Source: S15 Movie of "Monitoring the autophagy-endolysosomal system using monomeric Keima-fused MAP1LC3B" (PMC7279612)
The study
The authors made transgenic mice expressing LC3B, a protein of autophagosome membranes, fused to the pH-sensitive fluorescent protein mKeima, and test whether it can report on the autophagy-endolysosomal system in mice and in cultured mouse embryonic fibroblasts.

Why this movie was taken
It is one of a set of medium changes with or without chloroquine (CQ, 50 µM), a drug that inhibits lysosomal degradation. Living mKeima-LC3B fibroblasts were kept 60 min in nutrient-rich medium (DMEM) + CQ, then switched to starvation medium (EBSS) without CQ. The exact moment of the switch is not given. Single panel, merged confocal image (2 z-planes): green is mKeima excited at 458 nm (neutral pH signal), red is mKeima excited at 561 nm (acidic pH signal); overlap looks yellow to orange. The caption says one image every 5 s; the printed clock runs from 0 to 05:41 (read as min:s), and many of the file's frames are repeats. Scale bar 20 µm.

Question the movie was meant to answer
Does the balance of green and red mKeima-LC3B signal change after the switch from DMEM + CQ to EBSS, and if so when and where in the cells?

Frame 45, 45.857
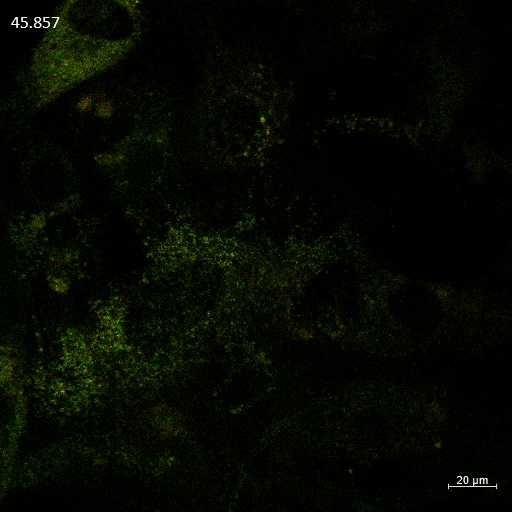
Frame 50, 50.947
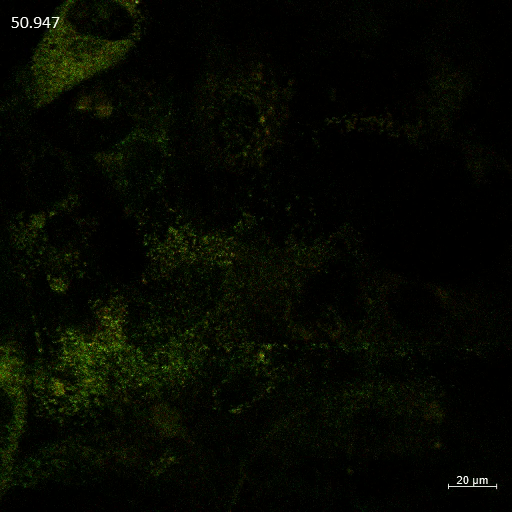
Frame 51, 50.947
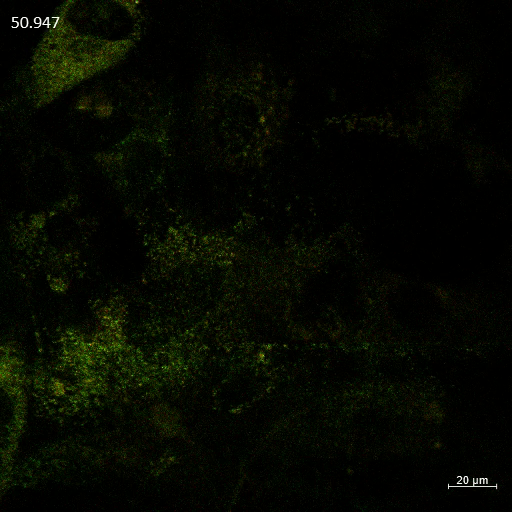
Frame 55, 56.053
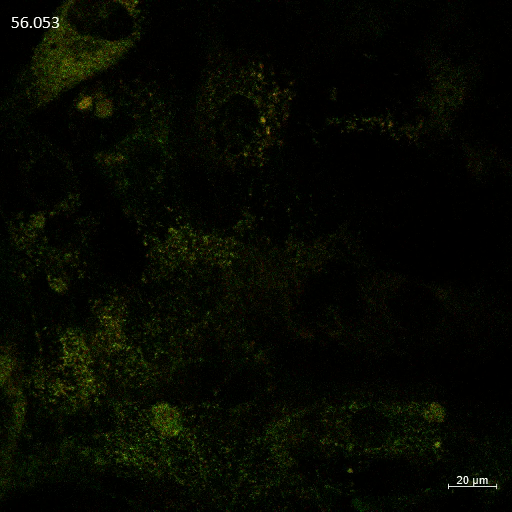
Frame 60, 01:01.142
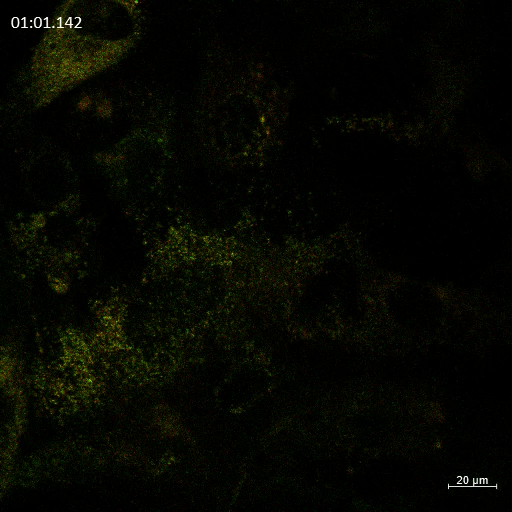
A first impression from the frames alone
The sparse nuclear signal appears to stay neutral-leaning while the surrounding cytoplasm turns acidic-leaning. Frames: after about 01:36 the close-ups show a dim nucleus with mainly neutral-signal specks, bordered by cytoplasm in which acidic signal dominates. Established knowledge: protons and small buffers cross nuclear pores readily, so a real cytosolic acidification should also reach nuclear mKeima-LC3B. Inference: if the contrast survives background correction, it argues against a simple cytosolic pH fall and favours many small, unresolved acidic vesicles making up the grain. The signal is weak, so an offset or autofluorescence in the 458 nm channel could mimic it.

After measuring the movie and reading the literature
The nucleus shifts along with the cytoplasm
After chloroquine medium is replaced by starvation medium, the dim signal over the nucleus of the large central cell turns acidic-leaning by about the same factor and at the same time as its cytoplasm, so the apparently 'neutral' nucleus is a colour offset that was already there before the switch.

The first reader saw a dim nucleus with mostly green specks inside a cytoplasm that had turned orange, and reasoned that a nucleus staying neutral would argue against a cytosolic pH fall. What cannot be tested here comes first: there is no nuclear-targeted probe and no full z-stack, so light over the nucleus cannot be assigned to the nucleus itself.

The premise still fails. The acidic/neutral ratio rises over 5 of 5 nuclei in this movie. In the large central one it goes from 0.37 to 1.02, a factor of 2.74 (95% 2.63-2.85), against 2.80 (2.76-2.84) for its cytoplasm. Four background patches give 2.73-2.85. Half-rise comes at 64.2 and 64.7 s, with no measurable lag and under a pixel of drift. The factor is flat from centre to rim, and the dimmest quarter of nuclear pixels shifts threefold. Had half of the signal stayed neutral, the factor would have been about 1.8. This meets the reader's own refutation test.

Some measurements go the other way. Without background subtraction, four of five nuclei shift less than their rings, the large one 2.45 against 2.69. The low nucleus stays lower after subtraction with the main patch (2.08 against 2.37), while the top-left one is higher (3.25 against 2.07). The three dimmest nuclei are too faint to compare closely.

A constant offset remains: the nuclear ratio is about four fifths of the ring's before and after. It appears in 4 of 4 nuclei in S14 and S16, where little shifts. Dim tiles outside nuclei lean green too, but the nucleus is slightly greener than tiles of equal brightness. Its cause is untested.

Elsewhere, 6 of 6 nuclei in S4 rise in EBSS and fall back in DMEM, and 4 of 4 in S11 share the acidic peak, though they later fall less than their cytoplasm.

The nuclear argument for unresolved acidic vesicles is therefore lost. The co-shift does not prove cytosolic acidification either. One smooth cell shifts 2.8-fold, which keeps that open; the paper's LysoTracker overlap and the absence of a shift with chloroquine kept on favour vesicles.

The paper plots the whole-field rise (Fig 9F) and, in the passages and figures I opened, does not compare nucleus with cytoplasm. A nuclear LC3 pool is known (PMC2843706).

Verdict: the stay-neutral nucleus is not real; the inference built on it is not supported.

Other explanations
1. A nuclear pool truly stays neutral, masked by haze. For: nuclear red scales with ring red; a two-epoch fit leaves a green-only remainder of 1-2 levels; the low nucleus shifts less. Against: red and green slopes disagree (0.39 against 0.28), so the model is imperfect; the profile is flat to the nuclear centre; the dimmest pixels shift threefold. About 0.15 for a minor hidden pool, 0.05 for most of the nuclear probe.
2. Real cytosolic and nuclear acidification contributes. For: equal fold and timing; the smooth cell at top left (grain CV 0.23 against 0.51; one cell) shifts 2.8-fold, its dimmest quartile 2.88. Against: out-of-focus vesicles could give the same. No cytosolic pH probe. About 0.3.
3. Only acidic vesicles, with haze over the nucleus. For: the field does not shift when CQ stays on (S16) and the paper reports LysoTracker overlap. Against: the smooth cell. About 0.5. The nucleus does not favour it over 2.
4. Focus or bleaching. Focus dims the ring at about 40-66 s, but the ratio plateau then holds for about 4 min. Under 0.05.

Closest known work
PMC7279612 (opened; the source): whole-field ratio rise for this switch; no nuclear measurement. PMC2843706 (passages opened): EGFP-LC3 has a substantial soluble nuclear pool that exchanges slowly with the cytoplasm, so some nuclear mKeima-LC3B is plausible; no pH readout. Left as new: only the measurement that signal over the nucleus shifts with the cytoplasm, which is expected under either haze or free proton exchange. PMC13622259 and PMC9556823 (search openings only): nuclear GFP-LC3 interactome; subcellular pH by lifetime imaging. Proton exchange through nuclear pores is established knowledge; my searches gave no paper to cite.

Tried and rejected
Specks versus matrix: both shift. Haze model: slopes disagree between channels, so no firm neutral pool. Regression over all frames: driven by the focus dip, not used. Background patch choice: large nucleus robust over four patches, the three dimmest nuclei not. Late S11, where nuclei fall less than rings: a hint that nuclear signal is not only haze or is partly background, too dim to use. Smooth or round green area in S4, identity unclear, shifts 1.3-fold against 1.4.

